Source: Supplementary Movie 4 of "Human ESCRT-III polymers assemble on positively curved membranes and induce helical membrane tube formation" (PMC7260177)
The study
The authors use purified human core ESCRT-III proteins (CHMP4B, CHMP2A, CHMP2B, CHMP3) and artificial membranes, with no cells, to ask how membrane shape affects ESCRT-III assembly and how the assemblies act on membranes. Methods include high-speed atomic force microscopy (HS-AFM), cryo-electron microscopy and membrane nanotube pulling.

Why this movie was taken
It tests two proteins in combination. A CHMP4B spiral was first allowed to form on a flat supported lipid bilayer (60% DOPC, 30% DOPS, 10% PI(4,5)P2) on mica; CHMP2B-ΔC, a C-terminally truncated form, was then added to 1 µM. It is a single-panel HS-AFM view from above, without fluorescent markers; the orange scale is surface topography, brighter normally meaning higher. The printed clock runs from 0 to 975 s over 196 frames, about 5 s per frame (the legend gives imaging at 1 frame/s). The exact moment of CHMP2B-ΔC addition relative to 0 s is not stated. Scale bar 50 nm.

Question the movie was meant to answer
Does CHMP2B-ΔC have any effect on a preformed CHMP4B spiral on a flat membrane and, if so, what and when?

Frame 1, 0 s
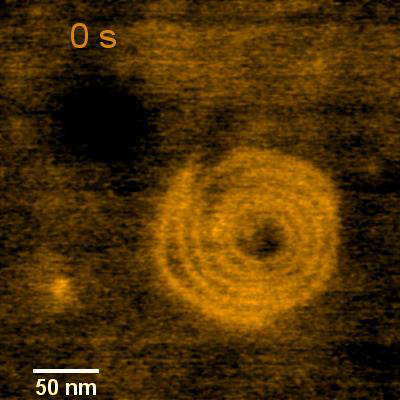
CHMP4B has polymerised on the flat bilayer into a spiral, a polymer of many small ESCRT-III subunits joined end to end and held to the acidic lipids (DOPS, PI(4,5)P2) largely by electrostatic attraction. In cells, CHMP4 proteins form the main ESCRT-III filament, and CHMP2 and CHMP3 proteins join later to remodel it for membrane constriction and scission. In related Snf7 spirals, filaments prefer a certain curvature, so inner turns are thought to be overbent and outer turns underbent, storing elastic energy; whether this holds here is an inference.

The spiral is now intact: several closely packed turns, roughly 135 nm across, surround an open centre about 30-35 nm wide. The turns separate on one flank, where an outer strand splays away and seems to end freely, so the packing between neighbouring turns is not uniform. The deep, round area beside it, about 70 nm wide, is probably a gap in the bilayer, though height alone cannot prove this.

The experiment asks whether CHMP2B-ΔC, whose truncation probably removes autoinhibition, binds, stiffens, reshapes or dismantles this polymer, or leaves it alone. It carries no label, so only changes in CHMP4B's topography can reveal it, and this frame may not be a true pre-addition baseline.

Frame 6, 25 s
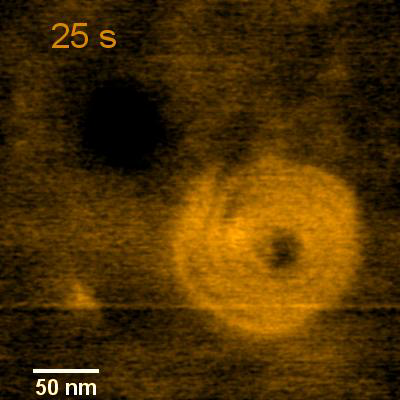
The CHMP4B spiral holds together over these 25 s. It keeps its overall size, its open centre and the outer strand splayed on one flank, and no turn visibly breaks, peels away or slides inward. Once the shared drift of spiral, neighbouring particle and bilayer gap is discounted, the polymer has not moved.

What changes is the relief: grooves between turns, clear at first, become shallow from about 10-15 s, so the spiral looks more like a continuous disc. CHMP2B-ΔC could be binding along the CHMP4B strands and filling those grooves, but a blunter or less closely tracking AFM tip is at least as likely. The rim looks slightly wider, both the centre and the bilayer gap look narrower, and the isolated particle also changes outline, as tip broadening would predict. So far there is no sign of disassembly or constriction. Binding that leaves the architecture intact remains possible, and returning grooves would argue against lasting filling.

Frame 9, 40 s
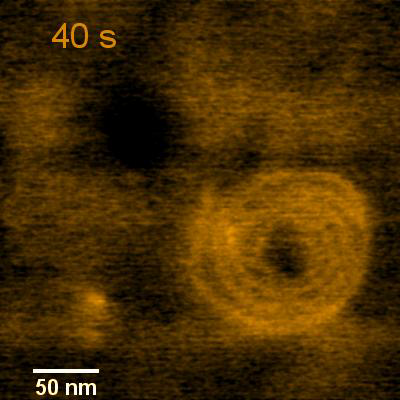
The CHMP4B spiral keeps its architecture, and the individual turns become visible again. From about 30 s, grooves reappear first on the flank opposite the splayed strand, and by 40 s several concentric turns can be followed around much of the ring. This argues against the earlier loss of grooves being lasting filling by bound CHMP2B-ΔC. A temporary loss of tip resolution explains it better, although weak, reversible binding is not excluded.

The open centre returns to about 30 nm, close to its starting size, so the inner turns have neither constricted nor clearly opened. The outer strand still splays, with a less distinct end, and no turn breaks or is lost. The spiral's slightly smaller outline is within what sharper tracking could produce. The bilayer gap, however, still looks narrower, which tip recovery alone would not predict; lipid may be spreading into it, or the uneven background may be masking its edge. No effect of CHMP2B-ΔC is yet evident.

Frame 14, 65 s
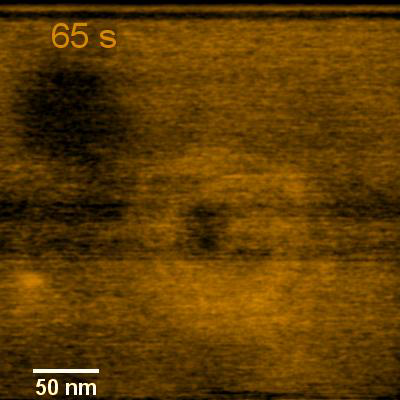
The CHMP4B spiral stays intact while it can be clearly resolved, and its later fading cannot yet be read as disassembly. From 45 to 55 s several concentric turns stand out, the outer strand still splays, and the open centre stays near 25-30 nm. This further weakens the idea of lasting groove filling by CHMP2B-ΔC.

Between 55 and 65 s the spiral, particle and bilayer gap shift together by roughly 50-65 nm and all blur, so the field moved under the tip rather than the polymer migrating. At 60 s old and new positions seem to overlap, probably from averaging scans. By 65 s the open centre and parts of the upper turns remain, but the lower half is unresolved. Adding CHMP2B-ΔC could cause such a disturbance, though the movie cannot confirm it.

The gap again looks at least 70 nm wide, though blurred, so my earlier suggestion of lipid spreading into it is doubtful. Recovery of the same turns would show that the spiral survived.

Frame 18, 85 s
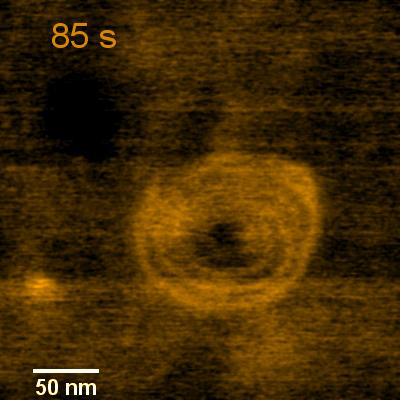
The CHMP4B spiral has survived the disturbance: its closed outline returns by 75 s, and by 80-85 s several separate turns can be followed, especially along the flank away from the bilayer gap. The earlier fading was therefore mainly lost imaging contact, not disassembly. Recovery within about 10 s, beside the same particle and gap, makes dissolution and regrowth unlikely.

The polymer spans roughly 143 by 127 nm, as wide as at the start but about 10 nm shorter along its other axis. No turn is clearly missing, and the bilayer gap looks shorter along that axis too, so imaging may explain it. On the side facing the gap, the rim is notched and an outer strand seems to diverge, so packing remains uneven, though I cannot be sure this is the original free end.

At 85 s the low centre extends toward the far flank, where the innermost turns look fainter. Inner subunits could be loosening or leaving, but the surrounding bilayer darkens in the same scan band, so levelling may explain it. If CHMP2B-ΔC is present, it has not rapidly dismantled or constricted the spiral.

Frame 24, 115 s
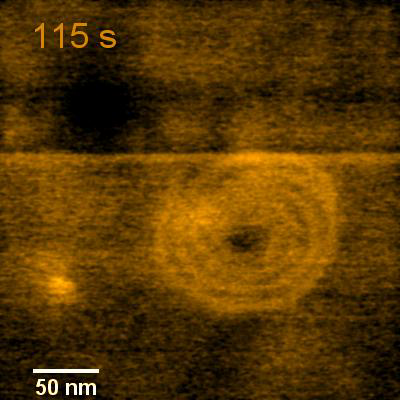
The CHMP4B spiral is stable over these 30 s, and its inner turns are still in place. The low centre becomes compact again by 90 s, and from 100 to 110 s several evenly spaced turns can be followed round the flank where they looked faint at 85 s. That faintness was therefore probably a height-levelling effect, not loss of inner subunits.

The polymer still spans roughly 140 by 120 nm, and its rim stays notched on the side facing the bilayer gap. The spiral, particle and gap shift together by about 15 nm, so the polymer has not migrated across the membrane. At 115 s the centre looks smaller and shallower, but the scan's height level jumps in that frame, so this is not evidence of constriction or inward growth.

If CHMP2B-ΔC is present, it has not visibly dismantled or repacked the CHMP4B filament. Sparse binding, or stiffening without a change of shape, would remain undetected here.

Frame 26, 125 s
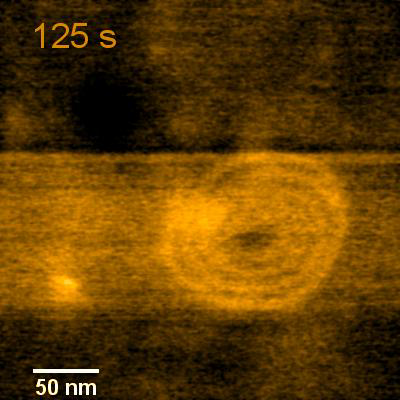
The CHMP4B spiral keeps its overall architecture, but one part of it now stands higher than the rest. On the flank facing the bilayer gap and the isolated particle, between the rim and the open centre, a small raised spot at 115 s broadens by 120 s and becomes a patch of roughly 50 by 30 nm by 125 s, hiding the turns beneath it. Protein could be accumulating there: CHMP2B-ΔC binding locally is one candidate, as are extra CHMP4B or a small lift of the membrane. Topography cannot tell these apart, and the bilayer beside that flank brightens too, so part of the gain is probably height levelling. Persistence and further growth would support real accumulation.

Elsewhere, turns remain visible on the flank farthest from the gap, and the polymer still spans about 140 by 120 nm. The open centre stays shallow and elongated, about 30 nm along its long axis, but with resolution this soft I would not call it filling or constriction.

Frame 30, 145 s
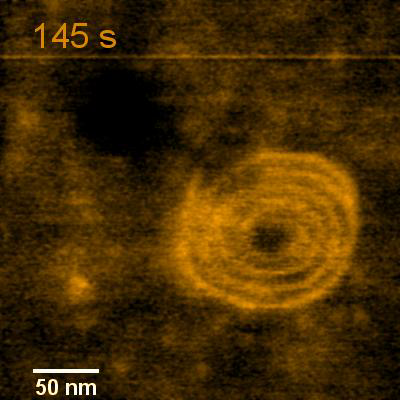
The CHMP4B spiral comes through with its turns still in place, and the raised patch proves temporary. The patch persists at 130 s, but by 135 s separate strands can be traced through it, and by 145 s only a diffuse, slightly higher area remains on that flank. The neighbouring bilayer drops back over the same frames, so my suggestion of local protein accumulation now looks unlikely; height levelling explains most of it, though brief, reversible binding cannot be excluded.

By 140-145 s several turns are sharply resolved, within an outline still near 137 by 118 nm, and the open centre is again round and about 27-30 nm wide. An outer strand projects from the notch toward the bilayer gap, probably the original free end. On the side away from the gap, a short, wider groove separates two inner turns in both frames, perhaps slight loosening or simply better resolution. CHMP2B-ΔC, if present, has still caused no evident constriction or disassembly.

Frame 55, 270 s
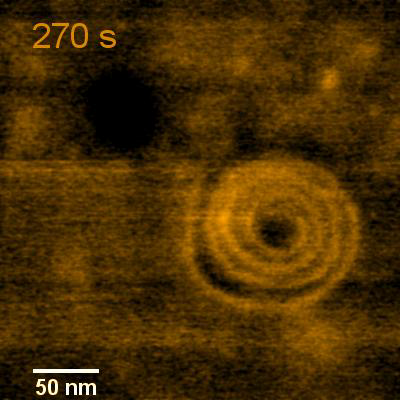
The CHMP4B spiral rearranges for the first time, beginning with its inner turns. Up to about 185 s the turns are separate and close together. At 195-205 s the outer strands stay sharp, but the turns inside them smear out and look lower on the flank facing the isolated particle. Sharp outer strands argue against a poor tip, so these inner turns are probably loose and moving between scans.

By 225-230 s they have restacked into a rounder group about 100 nm wide, leaving a crescent-shaped space beneath the outer turn. It persists to 270 s, about 10-15 nm across and nearly as low as bare bilayer, the first lasting change in packing. The outline narrows slightly, from about 139 by 123 to 132 by 118 nm, around an unchanged 28-30 nm centre, so the inner turns seem to have drawn away from the outer strand. Loss of a strand segment could look similar.

The isolated particle drops to about bilayer level from 195 s, while another appears across the spiral by 270 s, so unidentified protein may be binding and leaving. CHMP2B-ΔC may be weakening contacts or changing the filament's preferred curvature. The paper's CHMP4B-only movie shows no such change but lasts only 125 s, so slow stress release or pushing by the tip remains possible.

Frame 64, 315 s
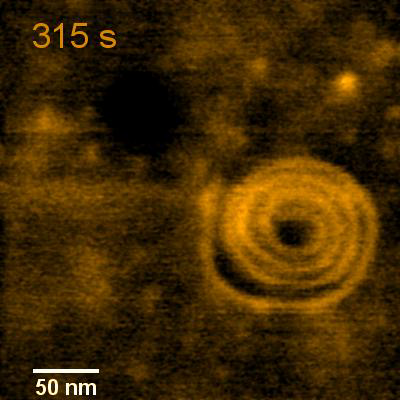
The CHMP4B spiral is keeping its outer strand detached, and the space beneath that strand now seems to be extending along the rim. Through 280-290 s the crescent is deep mainly where it is widest, still about 10-15 nm across. From 300 to 315 s a continuous low channel also follows the flank farthest from the bilayer gap, where the groove was narrower and shallower at 270 s. Better tip tracking explains part of this, but the open centre stays near 28 nm instead of widening too, so some real separation is likely.

The outer strand remains unbroken along the channel and spans about 135 by 118 nm, while the inner turns stay closely stacked. Contacts between turns are probably giving way locally, with the polymer itself intact. CHMP2B-ΔC binding could cause this by altering filament stiffness or curvature, as could slow relaxation of elastic stress. The spiral is neither constricting nor visibly losing turns.

A particle on the bilayer about 120 nm from the spiral's centre, on the side away from the isolated particle, becomes clearly higher between 285 and 315 s. Protein is probably gathering there, though its identity is unknown.

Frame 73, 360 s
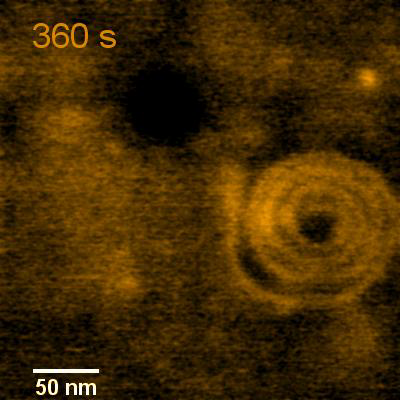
The CHMP4B spiral keeps its outer strand detached, but the space beneath it no longer looks as extensive. From about 330 s the channel along the flank farthest from the bilayer gap becomes shallower, and by 360 s only a pocket about 10 nm wide on the neighbouring flank remains clearly low. The outer strand still arches across both regions and splays toward the gap, so it has not broken.

Inner turns could be relaxing back toward the strand, or protein could be occupying the channel. However, grooves between the stacked turns fade over the same frames, so weaker tip resolution probably explains much of it. The channel's extension, which I read as partly real separation, is therefore less secure than the crescent itself.

The open centre stays near 27 nm, arguing against constriction. A small bump persists on the strand's outer edge from 340 s, possibly added protein or a kink. Spiral, particle and gap drift together. Any CHMP2B-ΔC effect remains limited to packing.

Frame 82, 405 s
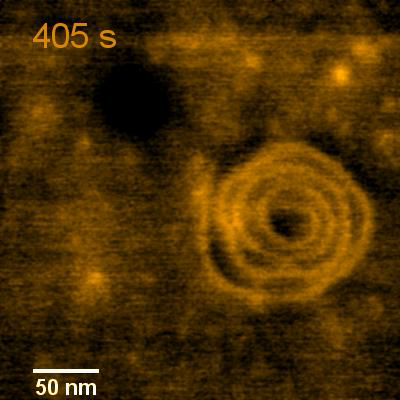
The CHMP4B spiral is changing shape at its rim, and its turns are separating in a further place. From about 370-380 s the round outer edge becomes peaked, and by 400-405 s it has straighter stretches meeting at blunt corners. The bilayer gap stays round, so scan distortion is an unlikely cause. At 405 s a narrow space also divides the outermost strands on the flank opposite the splayed end, and the channel farthest from the bilayer gap is visible again, so its fading at 360 s was mostly poor resolution.

The spiral still spans about 128 by 122 nm, with a centre near 27 nm and no obvious lost turns, so subunits are probably rearranging within the polymer rather than leaving. CHMP2B-ΔC could be stiffening segments or weakening contacts between turns, though spontaneous stress release or pushing by the tip could do the same. Small bumps on the nearby bilayer could be adsorbed protein, but the height level jumped at about 400 s, which may simply have exposed them.

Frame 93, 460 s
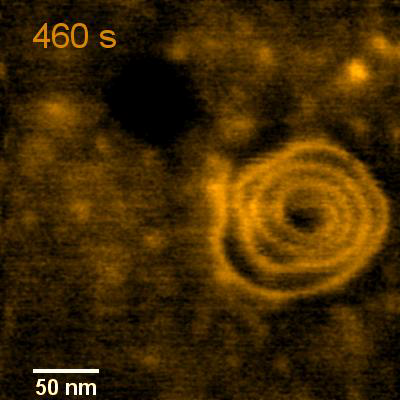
The CHMP4B spiral is loosening further between its outer strand and the turns inside, while staying whole. The crescent now joins the channel on the flank farthest from the bilayer gap, leaving one deep, continuous space about 10 nm wide. That channel recurs from 415 s onward, so the separation is more secure than it seemed at 360 s. At 460 s a space also shows beneath the rim's peak, but it is clear only in that frame.

The inner turns are flattened along the channel. The rim keeps its peak and the corner opposite the splayed strand, while its far edge has smoothed. The bilayer gap has itself looked angular since 415 s, weakening my earlier argument against scan distortion, though the uneven spacing between turns remains.

The spiral still spans about 134 by 122 nm, with a 28 nm centre, so turns are probably losing lateral contact without constriction or evident subunit loss. CHMP2B-ΔC could drive this, as could spontaneous stress release or tip forces.

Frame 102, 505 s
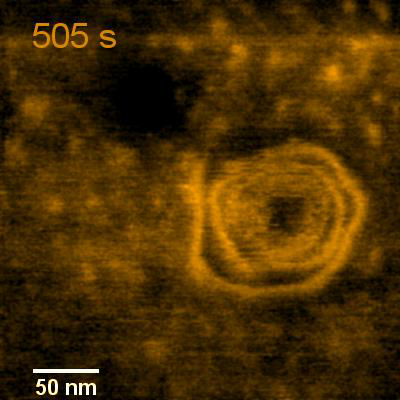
The CHMP4B spiral is becoming more polygonal: its outer strand now runs in nearly straight lengths joined by abrupt bends. On the splayed flank, the rounded turn into the crescent tightens into a corner by about 480-490 s. After blur at 500 s, the strand beside it is straight for roughly 75 nm at 505 s. The next strand is angular too, and a narrow space separates the two on the opposite flank. The bilayer gap looks rounder than it did at 415-460 s, so scan distortion is a less likely cause.

Straight lengths with sharp bends suggest stiff filament segments with strain concentrated at the corners. CHMP2B-ΔC could produce this by binding and stiffening CHMP4B; in other work, CHMP2B-ΔC forms a rigid shell on PI(4,5)P2-containing vesicles (PMC8033747). Relaxation after contacts between turns are lost could do so too.

Inner turns merge at 505 s while outer strands stay sharp. They could be disordered or coated with protein, but one frame after a blur cannot show this. The centre, now squarer, measures about 32 nm against 27-28 nm at 460-490 s; the blur may inflate it, but nothing suggests constriction. The span is about 133 by 116 nm, without clear disassembly.

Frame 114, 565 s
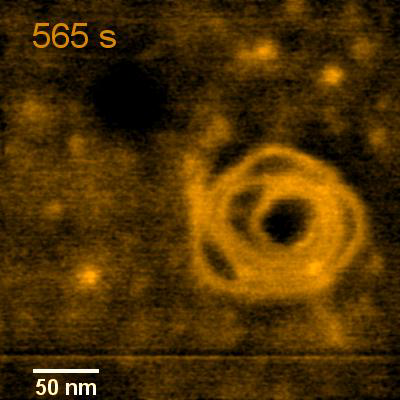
The CHMP4B spiral is reorganising its inner turns, and its open centre widens. From 510 to 525 s the inner turns stay smeared although outer strands and bilayer bumps are very sharp. Their merging at 505 s was therefore not simply poor resolution: they were probably loose and moving between scans. When separate turns return at 530-545 s, the tight inner coil, whose nearest side ran 10-15 nm from the middle, has given way to a rounder ring mostly 20-23 nm from it.

The centre grows from 27-28 nm before the disturbance to about 35 nm at 525 s and 37 nm at 565 s. The bilayer gap is no larger at 565 s, so a sharper tip does not explain this. The inner end may have uncoiled or lost subunits. Snf7 spirals on soft supports can also widen when the innermost ring buckles out of plane (PMC9023468), though rigid mica makes that less likely.

From about 535 s a crescent 15-20 nm across opens outside the new ring, on the splayed-strand side, while the channel farthest from the gap closes and the space beneath the rim's peak persists. Turns are probably regrouping into bundles, perhaps by sliding, as proposed for yeast ESCRT-III polymers (PMC6663469). CHMP2B-ΔC, stress release or tip forces could drive this. The span holds near 137 by 117 nm.

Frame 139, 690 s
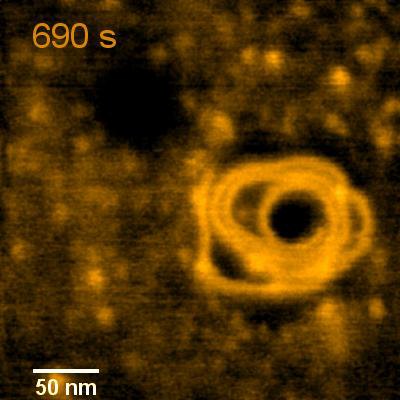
The CHMP4B spiral keeps regrouping its turns, closing one space while widening others. At 585-605 s the strand at the rim's peak still bows outward over a narrow space. By 650 s it lies against the turns beneath, leaving a flatter edge; blur at 630 s hides the exact timing. By 690 s a notch marks where this bundle meets the outer strand opposite the splayed end, which now forms a narrow loop.

The inner crescent persists even through blurred frames and is about 20 nm wide at 690 s, so this separation is secure. The original crescent, reduced to a pocket at 565 s, extends again along the channel farthest from the bilayer gap, beneath straight strands meeting at a sharp corner.

Lateral contacts are probably being exchanged locally while filaments stay continuous. CHMP2B-ΔC could promote this by altering contacts or stiffness; stress release or tip forces could too. The centre, about 35-40 nm, may have widened slightly, which argues against constriction. More bumps dot the bilayer at 690 s, possibly adsorbed protein, but stronger contrast could expose them.

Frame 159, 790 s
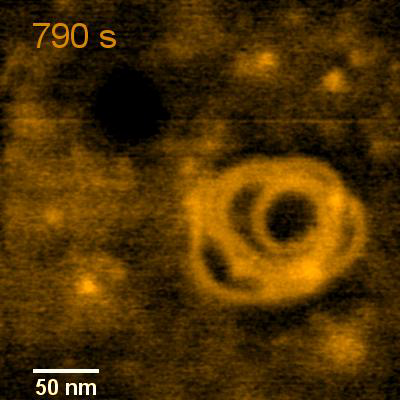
The CHMP4B spiral is still exchanging contacts between its turns, and this interval shows that the contacts are reversible. The strand at the rim's peak, which had settled against the bundle by 650 s, bows out again over a clear space at 740-755 s, then lies nearly flat by 775 s. The closure I described at 690 s was therefore not a stable zippering.

The innermost turns are also peeling free over a longer arc. From about 705 s the inner crescent extends as a groove around their lower side, and it persists through 790 s, leaving a slim ring around a centre still near 40 nm. The sharp corner by the original crescent rounds off, so its strain has probably relaxed.

Raised spots appear where strands converge, perhaps overlapping filaments or bound protein. Bilayer bumps become fewer as contrast falls, so they give no evidence of steady protein adsorption. CHMP2B-ΔC could be weakening lateral contacts, though stress release or tip forces remain possible; the polymer has neither constricted nor clearly disassembled.

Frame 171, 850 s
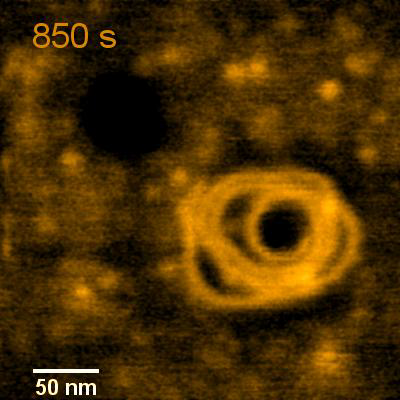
The CHMP4B spiral keeps its rearranged packing over this minute, so the loosened, regrouped state is lasting longer than the contact changes at the rim's peak did. Relief fades at 810-830 s, but the bilayer gap fades too, and by 840 s the same strands return: the inner crescent, the slim innermost ring, the original pocket by the splayed flank and the narrow loop opposite. The fading was lost tip resolution, not disassembly.

The rim becomes more angular by 850 s, with a flat edge where the peak had bowed and straight lengths meeting at corners by the loop. This again suggests stiff segments with bending concentrated at a few points, through CHMP2B-ΔC binding or redistribution of elastic stress. A faint bridge seems to divide the inner crescent at 850 s, perhaps a strand or protein crossing it, but one frame cannot establish this.

The centre, about 37-40 nm, shows no clear constriction. Bilayer bumps sharpen as contrast returns, so they remain weak evidence of protein adsorption.

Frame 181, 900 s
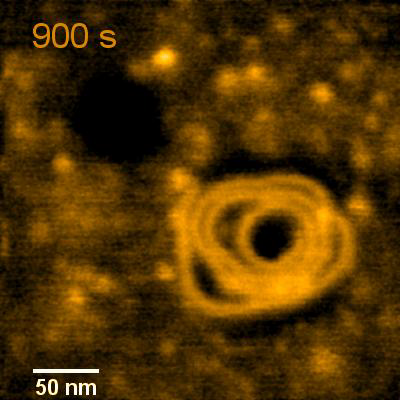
The CHMP4B spiral holds its regrouped packing, but the innermost ring has tightened slightly. The open centre narrows from about 39 nm at 850-860 s to about 36 nm from 875 s onward, and stays narrower at 900 s when strands are sharply resolved. The bilayer gap hardly changes, so tip broadening is an unlikely cause. The inner turn may be coiling inward, or subunits may be adding along its inner edge. The centre is still clearly wider than the 27-28 nm seen at 460-490 s, so this is not evidence of progressive constriction.

The inner crescent persists and the bridge suspected at 850 s is not maintained. The flat edge bows again, with a fine groove between its strands, and the notch beside the loop remains.

A particle beside the bilayer gap brightens by 865-875 s and stays, while another appears outside the notch by 900 s, preceded by a streak. Like the particle that grew at 285-315 s, they are better evidence of protein adsorption than the small bumps, but could be CHMP2B-ΔC, CHMP4B or aggregates. The span remains near 138 by 109 nm, without visible disassembly.

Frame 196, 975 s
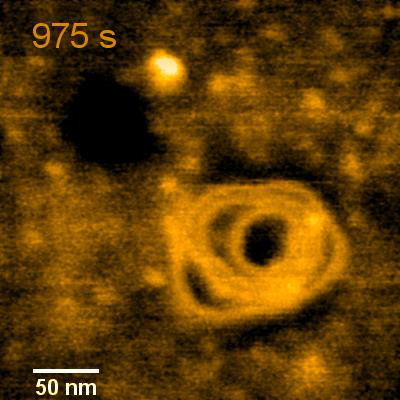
The CHMP4B spiral ends the movie in its regrouped packing, still whole. The inner crescent, the pocket by the splayed flank and the narrow loop opposite all persist, and the span stays near 138 by 110 nm. The centre remains about 36 nm across, so the slight tightening seen by 875 s has not progressed into constriction; it ends wider than at the start, when it was about 31 nm. The flat edge dips inward at 910 s and is nearly straight at 975 s, which suggests it remains flexible. Fine grooves soften after 925 s, probably through poorer tip resolution.

The particle beside the bilayer gap becomes distinctly larger and higher between 925 and 940 s and stays so, probably by gathering protein, though its identity is unknown. The particle outside the notch fades from 925 s and is gone by 975 s, so that adsorption was only transient.

Over 975 s, CHMP4B turns lost and exchanged lateral contacts and the inner coil opened, without evident wholesale disassembly. CHMP2B-ΔC may have loosened or stiffened the polymer, but without a CHMP4B-only recording of similar length, stress release or tip forces remain possible.

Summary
CHMP4B subunits form a filament that binds the acidic bilayer and coils into a flat spiral, with neighbouring turns held by lateral contacts. In related Snf7 spirals, turns away from their preferred curvature store elastic energy (PMC9023468); that this applies here is my inference. At 0 s the turns are closely packed around a centre about 31 nm wide, and one outer strand splays free. The packing shows no clear lasting change through 185 s, apart from fading caused by lost imaging contact. At 195-205 s the inner turns smear on one flank while the outer strands stay sharp, and by 225-230 s the outer turn stands apart along a crescent. From about 370-400 s the rim grows peaked and angular. At 505-525 s the inner turns smear again, and the tight inner coil opens into a rounder ring: the centre widens from 27-28 nm at 460-490 s to about 35 nm by 525 s and 40 nm by 690 s. From 535 s a space 15-20 nm wide opens outside this ring, while turns elsewhere merge into apparent bundles. The strand at the rim's peak closes and reopens its contacts between about 600 and 775 s. The regrouped, flattened polymer, near 138 by 110 nm against 141 by 137 nm at the start, persists to 975 s with a centre of about 36 nm.

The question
The movie answers this only partly. The CHMP4B spiral loses its regular packing after a delay: compact at 0 and 115 s, it has a detached outer strand from about 230 s, a wider centre from about 525 s, separated inner turns by 565 s and an angular, bundled form at 975 s. It is not evidently disassembled, constricted or lifted into a tube, although loss of subunits from the inner end cannot be excluded. Whether CHMP2B-ΔC causes the change is unresolved: the protein is unlabelled and its addition time is unknown. The paper's CHMP4B-only movie shows a spiral that keeps its rings, but it lasts 125 s, and this spiral too kept its turns that long. It therefore cannot rule out slow elastic relaxation or tip forces. The movie does argue against rapid, wholesale dismantling, if CHMP2B-ΔC reached the spiral.

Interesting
1. The isolated spiral becomes polygonal (505, 850 and 975 s) without visible neighbours pressing on it. CHMP4B segments may be stiffening, with bending concentrated at weak points; CHMP2B-ΔC does rigidify vesicles coated with it (PMC8033747). I am fairly sure of the shape, unsure of the cause. CHMP4B-only and wild-type CHMP2B recordings of 15 minutes or more, at varied tip force and scan direction, would test it.

2. Both main rearrangements come with inner turns that smear while outer strands stay sharp (195-205 and 505-525 s), and the second leaves a wider centre. The inner turns probably come loose before settling into new contacts, perhaps by sliding, as proposed for yeast ESCRT-III polymers (PMC6663469). I am confident about the smearing and widening, less so about sliding or uncoiling. Single unaveraged scans and marked subunits could show which turns move; varied tip force would show whether the tip loosens them.

3. A particle grows on the bilayer at 285-315 s and recurs through the movie, and another beside the bilayer gap brightens by 865-875 s and enlarges at 925-940 s. Protein may be gathering on the membrane, but its identity is unknown, and nearness to the gap could be chance. Labelled CHMP2B-ΔC and many gap-containing bilayers would test this.

